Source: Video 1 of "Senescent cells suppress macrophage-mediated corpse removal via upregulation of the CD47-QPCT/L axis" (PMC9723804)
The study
The authors make mouse and human cells senescent (permanently out of the cell cycle) in culture, add primary macrophages, and use live imaging and other assays to study how the two cell types interact.

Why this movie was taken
It is part of the basic description of the two-cell co-culture, with no other cells or targets added. Mouse embryonic fibroblasts from actin-GFP mice (green; GFP driven by the chicken beta-actin promoter, so it marks the cells and is not an actin label) were passaged until they stopped dividing (Hayflick limit). Bone marrow-derived macrophages from tdTomato+ mice (red/orange) were added at 10 macrophages to 1 senescent cell. Single panel: the fluorescence is overlaid on a grey image of the cells. IncuCyte S3 imaging, one image every 20 min for 48 h; the printed clock runs from 0d 0h 0m to 2d 0h 0m. Scale bar 300 µm.

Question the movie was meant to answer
How do the macrophages and the senescent fibroblasts behave when in direct contact over two days, and what happens to each cell type?

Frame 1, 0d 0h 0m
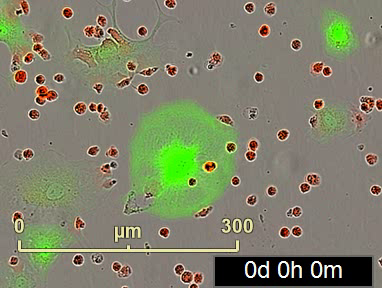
Two cell types share this dish: fibroblasts that have permanently stopped dividing and macrophages that can crawl over, probe and engulf other cells. Senescent fibroblasts generally stay metabolically active, enlarge and flatten, resist apoptosis and secrete cytokines and chemokines that can recruit immune cells. Macrophages weigh "eat-me" against "don't-eat-me" signals on a target's surface, and may kill it, engulf it or leave it alone. With no other targets present, the experiment tests which outcome follows prolonged contact, and whether contact changes the macrophages too.

The co-culture is at an early stage, with the fibroblasts spread and the macrophages still settling. The central fibroblast is about 150 µm across, flat and intact, and its GFP is brightest where the cell body is probably thickest. Other fibroblasts carry much less GFP, so faint signal alone does not mean a dying cell. Most tdTomato macrophages are compact, roughly 15–20 µm across and unpolarised, as expected soon after plating. A few have already elongated, including some along fibroblast margins, and several overlie or touch the central cell. This overlap cannot show whether they are on top, beneath or inside, so it is not evidence of engulfment in either direction.

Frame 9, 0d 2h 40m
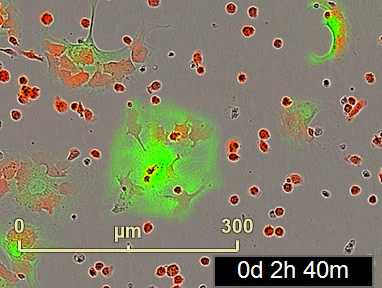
Contact with a senescent fibroblast is triggering local macrophage spreading. Within about an hour, macrophages at several fibroblasts become broad, thin and angular with pointed processes, and by 2h 40m they crowd these cells. Most tdTomato macrophages on bare substrate remain round, so time since plating alone does not explain the difference. Fibroblast-deposited matrix, surface ligands or secreted factors could promote integrin-based adhesion and actin-driven protrusion. The flattened macrophages look as though they may be wedged beneath or against the central fibroblast, but overlap cannot settle that; several round ones have not spread.

The central fibroblast stays broad and strongly GFP-positive, though its outline becomes more angular, which argues against membrane rupture so far. The small bright fibroblast at upper right changes more: after macrophages reach it, it narrows into a crescent with macrophages along its outer side. It keeps its GFP, so this probably reflects retraction or mechanical remodelling rather than lysis. No fibroblast is visibly engulfed.

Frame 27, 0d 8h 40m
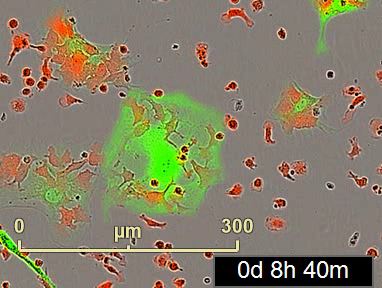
Macrophages are gathering on the senescent fibroblasts and staying motile there, while the fibroblasts remain intact. On the central cell, flattened tdTomato macrophages change position and shape from hour to hour, extending thin branched processes, and more of them occupy its periphery. This looks like continual probing or crawling, over or beneath it, rather than fixed attachment. The cell keeps its broad area, strong GFP and nuclear region with dark spots, probably nucleoli, so six more hours of contact have not lysed it.

Other fibroblasts remodel. The upper-left one loses its long processes as macrophages crowd its body. The upper-right one changes from a crescent to a body with a trailing tail as it shifts toward the field edge, which favours live retraction and migration over death. The bright lower-left cell narrows into a spindle, mostly in the last hour, probably by contracting or detaching part of its margin.

Macrophages on bare substrate now elongate too, so time explains some of the shape change, but few become as broad and thin as those on fibroblasts.

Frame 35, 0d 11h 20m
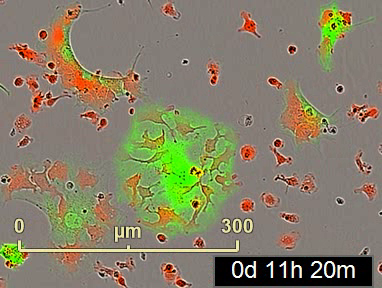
Several senescent fibroblasts are pulling in their margins while staying attached and GFP-positive, so contractile remodelling still fits better than lysis. Between 9h and 9h 40m the bright lower-left corner cell, a spindle until then, retracts its long process and becomes a compact body, partly out of the field, with macrophages attached.

The upper-left fibroblast acquires a smooth concave edge by about 10h, with macrophages crowded along its convex side. Such arcs in other fibroblasts are contractile actin bundles strung between adhesions; the macrophages may be occupying or disturbing the lamella, though the cell could simply be polarising.

The upper-right cell keeps its body and thin trailing process, and in the last 40 minutes a macrophage passes from the body into that process, apparently using it as a track. The whole field jumps about 23 µm in the final frame, so the cell's sudden apparent displacement is not contraction.

The central fibroblast rounds its outline but keeps about the same area. More thin, branched macrophages now spread across it, reaching the thick GFP-rich centre. These flat macrophages lack the halo of the round ones, so they probably lie beneath it, although the overlay cannot prove this. No fibroblast is visibly engulfed.

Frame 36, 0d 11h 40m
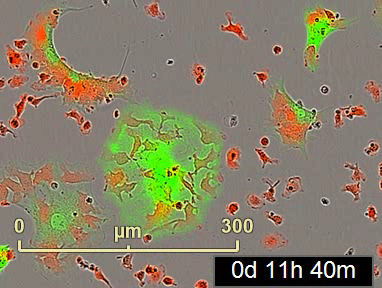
Macrophages are reshaping over minutes beneath or on the central senescent fibroblast, which tolerates it: its area and GFP-rich centre are maintained. In 20 minutes, a forked macrophage on its left lamella becomes a narrow vertical one, a long curved process beside it disappears, and a strongly tdTomato-positive macrophage near the lower margin spreads toward the centre. Protrusion and retraction this fast imply ongoing actin and adhesion turnover. The two dark, compact macrophages near the centre stay nearly put. Many fine dark specks lie scattered through the cytoplasm and are probably granules or vesicles, and a compact macrophage now partly hides the tight group of spots in the nuclear region, which still fits nucleoli.

The whole field shifted back about 20 µm, so the upper-right fibroblast did not migrate. Its thin process looks broader because the macrophage inside its outline has now reached the far end, about 20 µm beyond where it entered. The upper-left fibroblast keeps its arc, but the lower part becomes ragged, perhaps from lost tension or macrophages reaching the edge. No fibroblast visibly lyses or is engulfed.

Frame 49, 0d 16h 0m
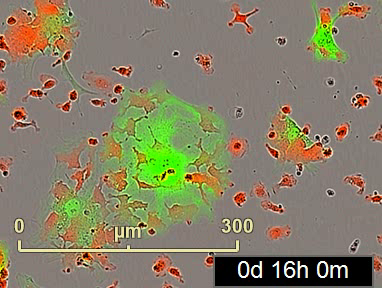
The fibroblasts are still migrating and changing shape, and their movement now tests what keeps macrophages flat. The upper-left cell holds its arc until about 14h 40m, then its body pulls away within 40 minutes, leaving a thin, GFP-poor tail toward the central cell. Rear contraction outrunning adhesion release would explain this. Macrophages stranded along the tail are compact and haloed, while those still with the body stay broad. This suggests that flattening largely depends on continued fibroblast contact or cover and reverses when it ends. One flat macrophage persists off the fibroblast, perhaps on matrix left behind, so cover is not essential.

The middle-right fibroblast contracts by 13h, becomes a spindle by 14h, then respreads by 16h, which argues that its contraction was not a step toward death. The dim fibroblast to the lower left of the central cell, a different cell from the bright one that compacted in the corner, withdraws its far margin and moves against the central fibroblast, which keeps its area and GFP-rich centre while macrophages continue rearranging across it. No fibroblast visibly lyses or is engulfed.

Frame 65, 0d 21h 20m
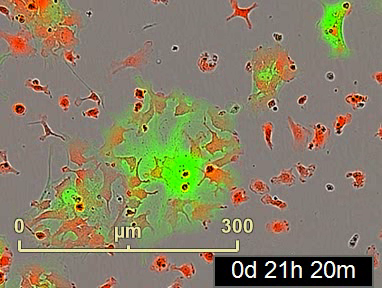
Macrophages can slip into the flat, hidden position at a fibroblast's edge, and one does so in view. A rounded macrophage outside the central cell's right margin reaches it by 17h, loses its compact body and halo between 17h 40m and 18h 40m, and becomes thin and angular within the GFP-positive lamella. Squeezing beneath the lamella best explains this. By contrast, compact, haloed macrophages near the nucleus of the dim lower-left cell, and the pair at the central cell's thick centre, do not flatten, so they probably sit on top, though internalisation cannot be excluded.

The middle-right fibroblast moves its nucleus about 55 µm between 16h and 17h. It leaves behind macrophages that become compact or elongated but keeps flat ones within its outline as it respreads, again linking flattening to cover. Yet the flat macrophage off the upper-left cell stays spread as it crawls roughly 50 µm away, which weakens my residual-matrix explanation.

The central cell's smooth upper-right edge becomes ragged as macrophages occupy it, but its GFP-rich centre persists. The upper-right fibroblast contracts, then respreads. No fibroblast visibly lyses.

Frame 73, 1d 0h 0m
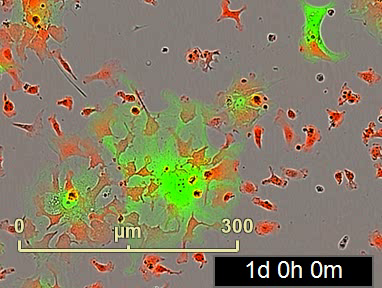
The macrophages' shape still follows fibroblast cover, now even within one cell. A macrophage straddling the central fibroblast's upper edge keeps a broad, thin body inside the lamella while its processes outside are dark and narrow. By 24h the lamella beside the middle-right fibroblast has withdrawn into a concave notch, and a compact, granular macrophage lies in the gap, probably one that had been covered. The middle-right fibroblast narrows by 22h 20m, shifts toward the central cell by 22h 40m leaving compact macrophages behind, then respreads; each such recovery makes lethal contraction less likely.

The lower-left fibroblast retracts its tail by 22h 40m and spreads radially, ringed by flat macrophages, its cytoplasm coarsely granular.

A small haloed body travels tens of micrometres from the central cell's upper-left lamella to its GFP-rich centre without flattening. It may be riding the upper surface on retrograde actin flow, crawling, or moving inward after engulfment by the fibroblast; the overlay cannot decide. No fibroblast visibly lyses.

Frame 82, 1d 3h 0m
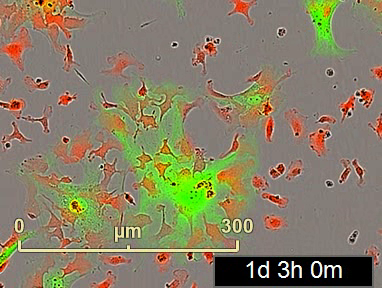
The central fibroblast is pulling in part of its margin while the rest stays anchored. The small notch facing the middle-right fibroblast deepens, mainly after 2h, into a smooth bay between two remaining lamellar arms, as expected where contractile actin arcs span fixed adhesions. A macrophage at its base becomes narrow and beaded as cover recedes, matching earlier exposures. The GFP-rich centre persists, so this still looks like local retraction rather than collapse. The middle-right fibroblast also becomes asymmetric, with a dark, stretched macrophage along its new concave edge.

The macrophages are proliferating as well as crawling. On bare substrate beside the central cell, one rounds up at 2h, is a pair of equal halves at 2h 20m, and the pair persists, which fits mitosis. Bone marrow-derived macrophages are known to proliferate with M-CSF (PMC12159446).

Flat and compact forms remain separate. In the lower-left fibroblast, a compact, haloed macrophage works its way around the nucleus and ends over it, still rounded; those beside the central nucleus gather into a tight cluster. This favours movement on the upper surface, although uptake by the fibroblast cannot be excluded. In the upper-right fibroblast, tdTomato signal passes roughly 50 µm from its base into its upper body, probably one macrophage crawling along it. No fibroblast visibly lyses.

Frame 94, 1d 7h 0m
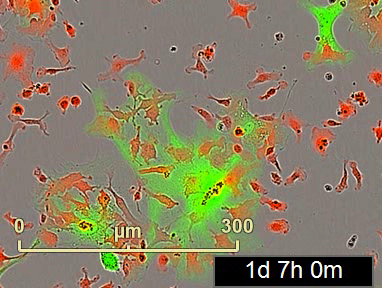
The central fibroblast reverses its local retraction: the lamella advances back into the bay, mainly after 5h, probably through renewed protrusion and adhesion. Broad, flat macrophages now occupy the refilled area, again linking flattening to cover. The middle-right fibroblast narrows into a spindle by 5h, then respreads by 6h 20m, exposing compact or elongated macrophages behind it.

The fibroblast at the bottom edge changes most sharply. It shifts sideways while flat, with a single clear nucleus, until 6h 40m; only 20 minutes later it is a dense, smooth, strongly GFP-positive body about 25–30 µm across, with no nucleus to be seen. Rounding this fast and complete is what a cell does on entering mitosis, which would mean it had escaped arrest, but abrupt contraction, detachment or early death could look the same. Retained GFP argues against lysis, and its next shape should decide.

In the upper-right fibroblast, tdTomato signal moves back through the waist and broadens at the base, supporting a motile macrophage. The dark cluster at the central nucleus stretches into a row roughly 35–40 µm long, so it may be granules within elongating macrophages rather than separate compact cells. No engulfment is evident.

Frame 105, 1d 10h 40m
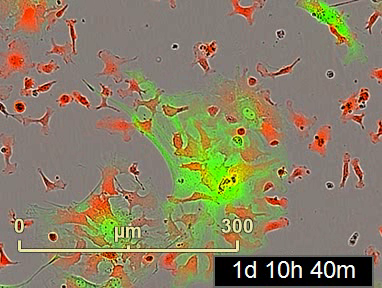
The bottom-edge fibroblast was not dying; it divides. Its dense body pinches into two joined lobes at 7h 20m, and by 7h 40m these are two bodies of nearly equal size, each about 240 µm², linked by a thin bridge. Both are flattening by 8h 20m, two separate cells lie side by side by 9h, and two nuclei are visible by about 10h where there had been one. Rounding, symmetric cleavage and respreading within about 80 minutes is best explained by mitosis and cytokinesis, so this fibroblast was not arrested. Single-cell work found cycling cells and possible escapees in senescent mouse embryonic fibroblast cultures (PMC7431633).

In the lower-left fibroblast, the dark, compact macrophage stretches off the nucleus and moves to its far side, ending about 40 µm away. The uncovered nucleus looks intact, with spots that are probably nucleoli. This escape favours crawling on the upper surface over internalisation.

The central fibroblast contracts its left margin into a long, smooth arc, but its upper lamella fills the bay facing the middle-right fibroblast, which respreads against it. As the arc passes inward, mainly after 10h, one macrophage loses its GFP-positive cover yet remains broad, so flattening can outlast cover for at least tens of minutes. The dark cluster near the central nucleus rearranges but stays.

The upper-right fibroblast narrows and shifts toward the field edge. No fibroblast visibly lyses or is engulfed.

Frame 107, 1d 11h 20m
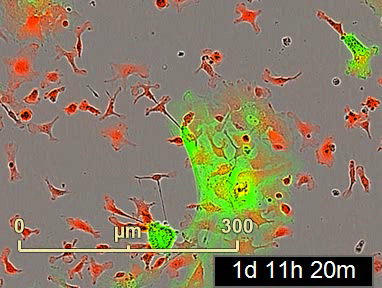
The lower-left fibroblast rounds up, and after the bottom-edge cell's division the likeliest reason is mitosis. It is still broad with one clear nucleus at 11h, but 20 minutes later it is a dense, granular body about 40 µm across, its nucleus no longer visible. This matches how the earlier cell looked just before it cleaved. A sudden win of actomyosin contraction over adhesion, or early death, remains possible until it cleaves or respreads; retained GFP and a smooth outline argue against lysis.

The rounding shows that macrophages bind both fibroblast and substrate: several are stretched toward the body, and one trails a straight process about 60 µm long, presumably under tension. Newly exposed macrophages narrow within 20 minutes, yet the broad one left beside the central fibroblast stays spread, so loss of cover does not produce one fixed response.

The central fibroblast withdraws its upper-left arm, its margin becoming strongly GFP-positive as it thickens, with a macrophage still tethered at the tip. The upper-right fibroblast shortens after 11h and pulls in its upper end, stretching a macrophage that clings there, but it stays irregular and partly spread, so this is contraction rather than mitotic rounding. No engulfment is evident.

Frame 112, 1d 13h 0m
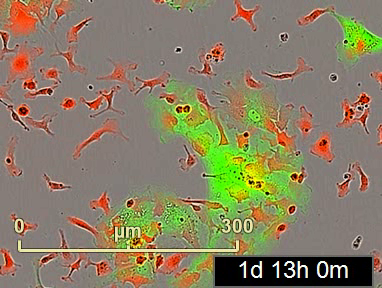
The lower-left fibroblast divides, the second to do so in this corner within about five hours. Its body stays rounded for about 40 minutes, then at 12h is pinched into two dense GFP-positive masses of similar size, about 560 and 460 µm², joined by a narrow neck. Both spread within 20 minutes, giving two granular, flat cells by 13h. Chromosomes cannot be resolved, so a binucleate cell pulled into a dumbbell is not excluded, but the timing and the near-equal halves favour cytokinesis in a cell that was never fully arrested or escaped.

The macrophage tethered to it by a long process lets go between 12h and 12h 20m and shortens beside the central fibroblast, consistent with a process under tension.

The central fibroblast rebuilds its withdrawn upper-left arm as a broad lamella, mainly after 12h, while its left margin remains a concave arc. A compact, haloed macrophage on this arm becomes two equal, touching halves at 13h. This looks like macrophage division in place, probably on the fibroblast's upper surface, so contact does not stop macrophages from cycling. The upper-right fibroblast also respreads. No fibroblast visibly lyses or is engulfed.

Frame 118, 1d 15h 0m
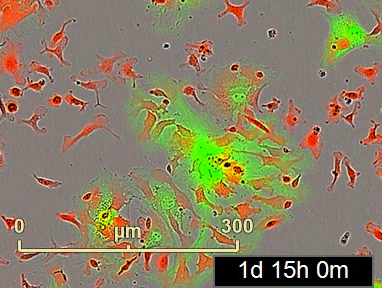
The two daughters of the lower-left fibroblast are spreading and moving apart, as cells do after cytokinesis. By 15h a thin or empty zone opens beside the left daughter. The right daughter shows a discrete nucleus from about 13h 20m, while macrophages cover the left one's centre. The third granular GFP-positive patch below them is a neighbour, not a further fragment: a nucleated cell already at the bottom edge, probably a daughter of the division there, migrates up. It drags a long granular tail that it has pulled in by 15h.

The central fibroblast is redistributing its lamella. It withdraws its upper margin into a smooth arc, strongest by 14h 40m, opening a gap beside the middle-right fibroblast. Meanwhile its concave left margin advances as a thin sheet from about 13h 40m. The GFP-rich centre persists.

Within the upper-left arm, a flat macrophage rounds into a sphere about 17 µm across by 14h, is two adjoining bodies at 14h 40m, and these flatten into two elongated macrophages by 15h. This is probably macrophage mitosis, so rounding under apparent cover need not mean release from it. Another rounds briefly beside the central nucleus without a resolved division. No fibroblast visibly lyses.

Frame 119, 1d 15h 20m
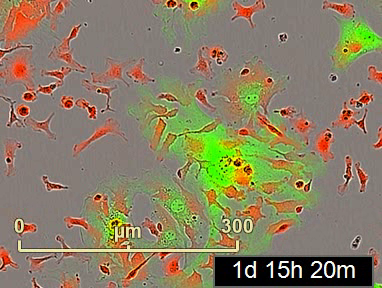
Macrophages keep remodelling under or on the central fibroblast, which holds its spread area, GFP-rich centre and right-hand lamella. Much of the apparent displacement is a shift of the whole field by about 15 µm. Within the upper-left arm, the two macrophages that have just formed by division draw apart: one becomes a spindle toward the GFP-rich centre, the other a short jagged body, and a long, thin process still seems to join them. Their neighbour narrows to a straight-sided body. Below the nucleus, a jagged macrophage draws in its points as another extends a new upward process, so neighbours sharing one host do not move in concert.

At the concave left margin, a compact macrophage becomes dark and branched beside bare substrate. The recently advanced thin sheet has probably withdrawn locally, again linking exposure to narrow processes.

The daughters of the lower-left fibroblast remain spread, with a clearer smooth-edged gap beside the left one. The cell that migrated up from below now spreads on the gap's far side, its nucleus distinct beneath that of the right daughter. The compact macrophages near the central nucleus stay put. No fibroblast visibly lyses or is engulfed.

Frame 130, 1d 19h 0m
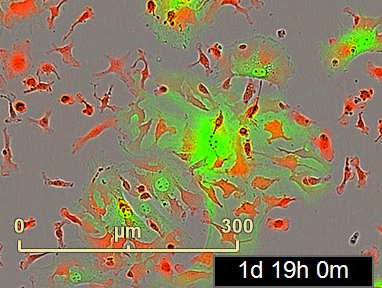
Macrophages are leaving the central fibroblast's nucleus, and the nucleus underneath looks intact. The dark cluster loosens from about 16h 40m: one granular macrophage works up to the edge of the GFP-rich centre and ends as a spindle, while two others move several tens of micrometres outward. As they separate, each carries its own dark granules and tdTomato, so crawling over the fibroblast now fits better than internalisation. The tight group of round dark spots stays behind, as nucleoli should.

The middle-right fibroblast pulls away by 17h 20m, leaving a taut, concave edge. Exposed macrophages narrow, one still tethered by a long straight process, before the central lamella re-advances around them by 19h.

In the lower-left group the gap closes, and two nuclei about 40 µm apart are clear on its right side. One belongs to the right daughter and the other to the cell that migrated up from the bottom edge; the left daughter's nucleus begins to show beneath macrophages by 18h 20m. So the count does not argue against a simple two-way division. A macrophage between these cells rounds up by 17h 40m and is a pair of equal halves at 18h 20m, another probable macrophage division. No fibroblast visibly lyses.

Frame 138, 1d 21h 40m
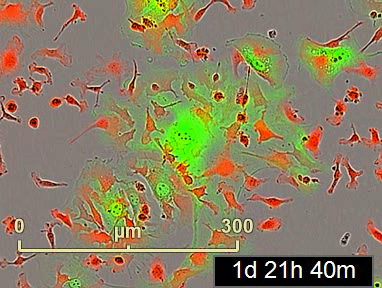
Macrophages keep switching between flat and compact forms without leaving their host. The spindle-shaped one above the central nucleus moves off and rounds up. At the lower edge of the GFP-rich centre, flat, jagged macrophages become compact and haloed by 20h 20m, then line up along the border with the lower-left group, one respreading. They may be releasing adhesions, emerging onto the upper surface, or being squeezed by fibroblast tension. The tight dark spots persist in the now bare central nucleus, strengthening nucleoli as their identity.

In the lower-left group, a macrophage fully uncovers the left daughter's nucleus by 20h; it is round, with several dark spots, and looks intact. A slit reopens with this nucleus on one side and two on the other, those of the right daughter and of the cell that came from below. Three cells with one nucleus each now account for the group, which supports completed division over a binucleate cell.

The middle-right fibroblast withdraws its left side by 20h 20m, then respreads as a fan, with a macrophage tethered to its taut rear throughout. The upper-right one broadens. No fibroblast visibly lyses or is engulfed.

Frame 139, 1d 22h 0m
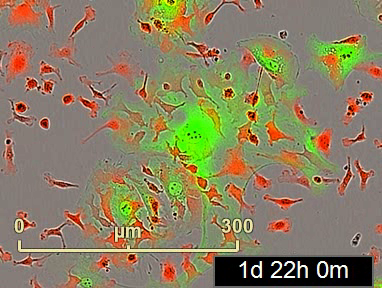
The macrophages are still probing, while the senescent fibroblasts beneath or around them hold their ground; much of the apparent displacement is a field shift of about 15 µm. Along the border between the central and lower-left fibroblasts, the compact row stays in place, but its upper member pushes out several spiky processes. Beside the GFP-rich centre, another macrophage stretches from a small flat patch into a long band following its edge. This fits fresh actin-driven protrusion within 20 minutes.

The central fibroblast's lower-right margin becomes a sharper concave arc and withdraws slightly, probably under contractile tension; a macrophage in the bay loses most of its link to the lamella. On the upper-right fibroblast, a macrophage retracts its long outward process.

In the lower-left group, compact macrophages elongate along the slit and partly re-cover the left daughter's nucleus, while the right daughter's stays clear. The central nucleus keeps its dark spots, and no fibroblast visibly lyses or is engulfed.

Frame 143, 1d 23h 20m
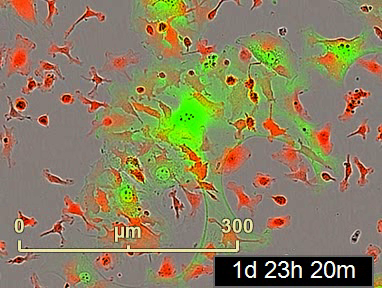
The central fibroblast is pulling in its lower-right lamella and shifting its body the other way, so tension now seems to be moving the whole cell. The margin withdraws roughly 35 µm, mostly by 22h 40m, into a taut concave arc, leaving a narrow GFP-positive stalk below. The nucleus, spots intact, moves about 25 µm away from it after allowing for field shift. A macrophage uncovered by this rounds its points into a broad oval, again showing that exposure need not narrow it.

Along the border, the compact row stays rounded until 23h, then respreads into jagged shapes within 20 minutes, so its compaction was reversible. The lower-left group withdraws its lower margin from about 22h 40m, exposing a dark, narrow macrophage, and its slit closes.

At the central fibroblast's upper lamella, between the top-edge and middle-right fibroblasts, cargo seems to change hands. A stretched macrophage holds a cluster of dark bodies until 22h 40m; at 23h they lie beside it, and by 23h 20m they sit in a GFP-rich patch about 20 µm across while its tdTomato lies next to them. It has probably let go of debris that a fibroblast has covered or taken up. Senescent tumour cells can engulf other cells (PMC9632905), but the overlay cannot show uptake here. No fibroblast visibly lyses.

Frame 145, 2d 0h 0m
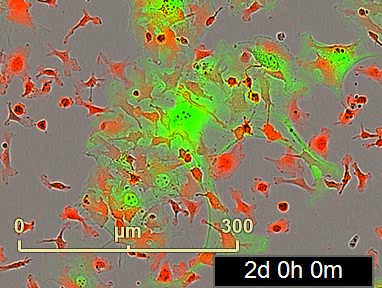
The central fibroblast is still drawing its body away from its anchored stalk. After allowing for field shift, its nucleus, spots intact, moves about another 10 µm away. The stalk narrows near the body into a strongly GFP-positive strand, probably under tension. Macrophages bunched at its top spread out single file, elongating along the stalk, which could reflect contact guidance or squeezing.

On the upper lamella the two macrophage forms stay distinct. Four dark, haloed macrophages remain compact, one still tethered to the middle-right fibroblast, while a few smaller rounded ones flatten, mainly by 23h 40m. A broad macrophage along the GFP-rich centre draws out into a thin band roughly 70 µm long. The GFP-rich patch holding the dark bodies broadens and dims but keeps them, with the macrophage still alongside, so they remain with the fibroblast. The middle-right fibroblast keeps its fan.

After two days, the trackable fibroblasts remain GFP-positive and mostly well spread, with intact-looking nuclei where visible, and none visibly lysed or engulfed. Two divided, so not every fibroblast here was arrested, and macrophages divided too. Macrophages persistently occupied but did not clear their hosts; whether contact impaired their engulfing ability cannot be judged without another target.

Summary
Senescent fibroblasts and macrophages lived in sustained, dynamic contact. At 0h most macrophages were compact. By 2h 40m those on fibroblasts had become broad, thin and angular, while most on bare substrate stayed round; many of the latter elongated by 16h. Flat macrophages probably lay beneath fibroblast lamellae, and one slipped into this position at a cell's edge by 18h 40m. When fibroblasts pulled away, many exposed macrophages narrowed or compacted, though some stayed spread. Others remained compact, apparently on upper surfaces.

Fibroblasts kept contracting, migrating and respreading, probably through changing actomyosin tension and adhesion. The central fibroblast kept its area to within roughly a tenth over the first day, then repeatedly withdrew and re-advanced its margins, and pulled away from an anchored stalk from about 1d 22h. At 2d 0h its nucleus looked intact and macrophages still occupied its lamella. Two fibroblasts rounded and split into near-equal halves that respread, the bottom-edge cell at 1d 7h 20m and the lower-left cell at 1d 12h. At least four macrophages also appeared to divide, on bare substrate and on fibroblasts.

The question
Macrophages accumulate on senescent fibroblasts, keep probing and reshaping, and largely stay, but do not visibly kill or engulf them. Trackable fibroblasts remain GFP-positive and motile. The tdTomato-covered part of the tracked area rises from about 8% to 29%, through spreading, arrival and division that cannot be separated here. The movie answers the behavioural question clearly for this field: compare 0h, 16h, 1d 7h 20m, 1d 12h and 2d 0h. It answers the mechanism only partly. Cells leave and enter the field, overlap hides internalised fragments, and there is no non-senescent or fibroblast-only control. "Don't-eat-me" signals are a plausible guess, since senescent mouse lung fibroblasts carry more CD47 (PMC8508564). Whether contact weakens macrophage engulfment is not tested.

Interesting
First, flattening usually followed fibroblast cover, suggesting that confinement or adhesion beneath a lamella controls macrophage shape. I am moderately confident, because some stayed flat when exposed and one rounded under apparent cover to divide. Confocal stacks or electron microscopy would settle position; confinement under inert gel would separate mechanics from ligands.

Second, not all fibroblasts were arrested. The bottom-edge cell went from one nucleus to two cells and two nuclei, and the lower-left cell repeated the sequence; the third nucleus later seen in that group belonged to a cell that migrated up from the bottom edge. I am fairly confident of both divisions. Senescent mouse embryonic fibroblast cultures are known to contain cycling cells and possible escapees (PMC7431633). A nuclear reporter with EdU and p16 or p21 staining would show how many cells cycle, and fibroblast-only wells whether macrophages matter.

Third, near the end a cluster of dark bodies passed from a macrophage into a GFP-rich fibroblast zone. Uptake by the fibroblast is possible but my confidence is low; confocal imaging with an acid-sensitive dye would tell covering from engulfment. Separately, other fibroblasts contracted and recovered without dividing, so neither contraction nor rounding marks death here; a caspase or membrane-integrity dye would check this.

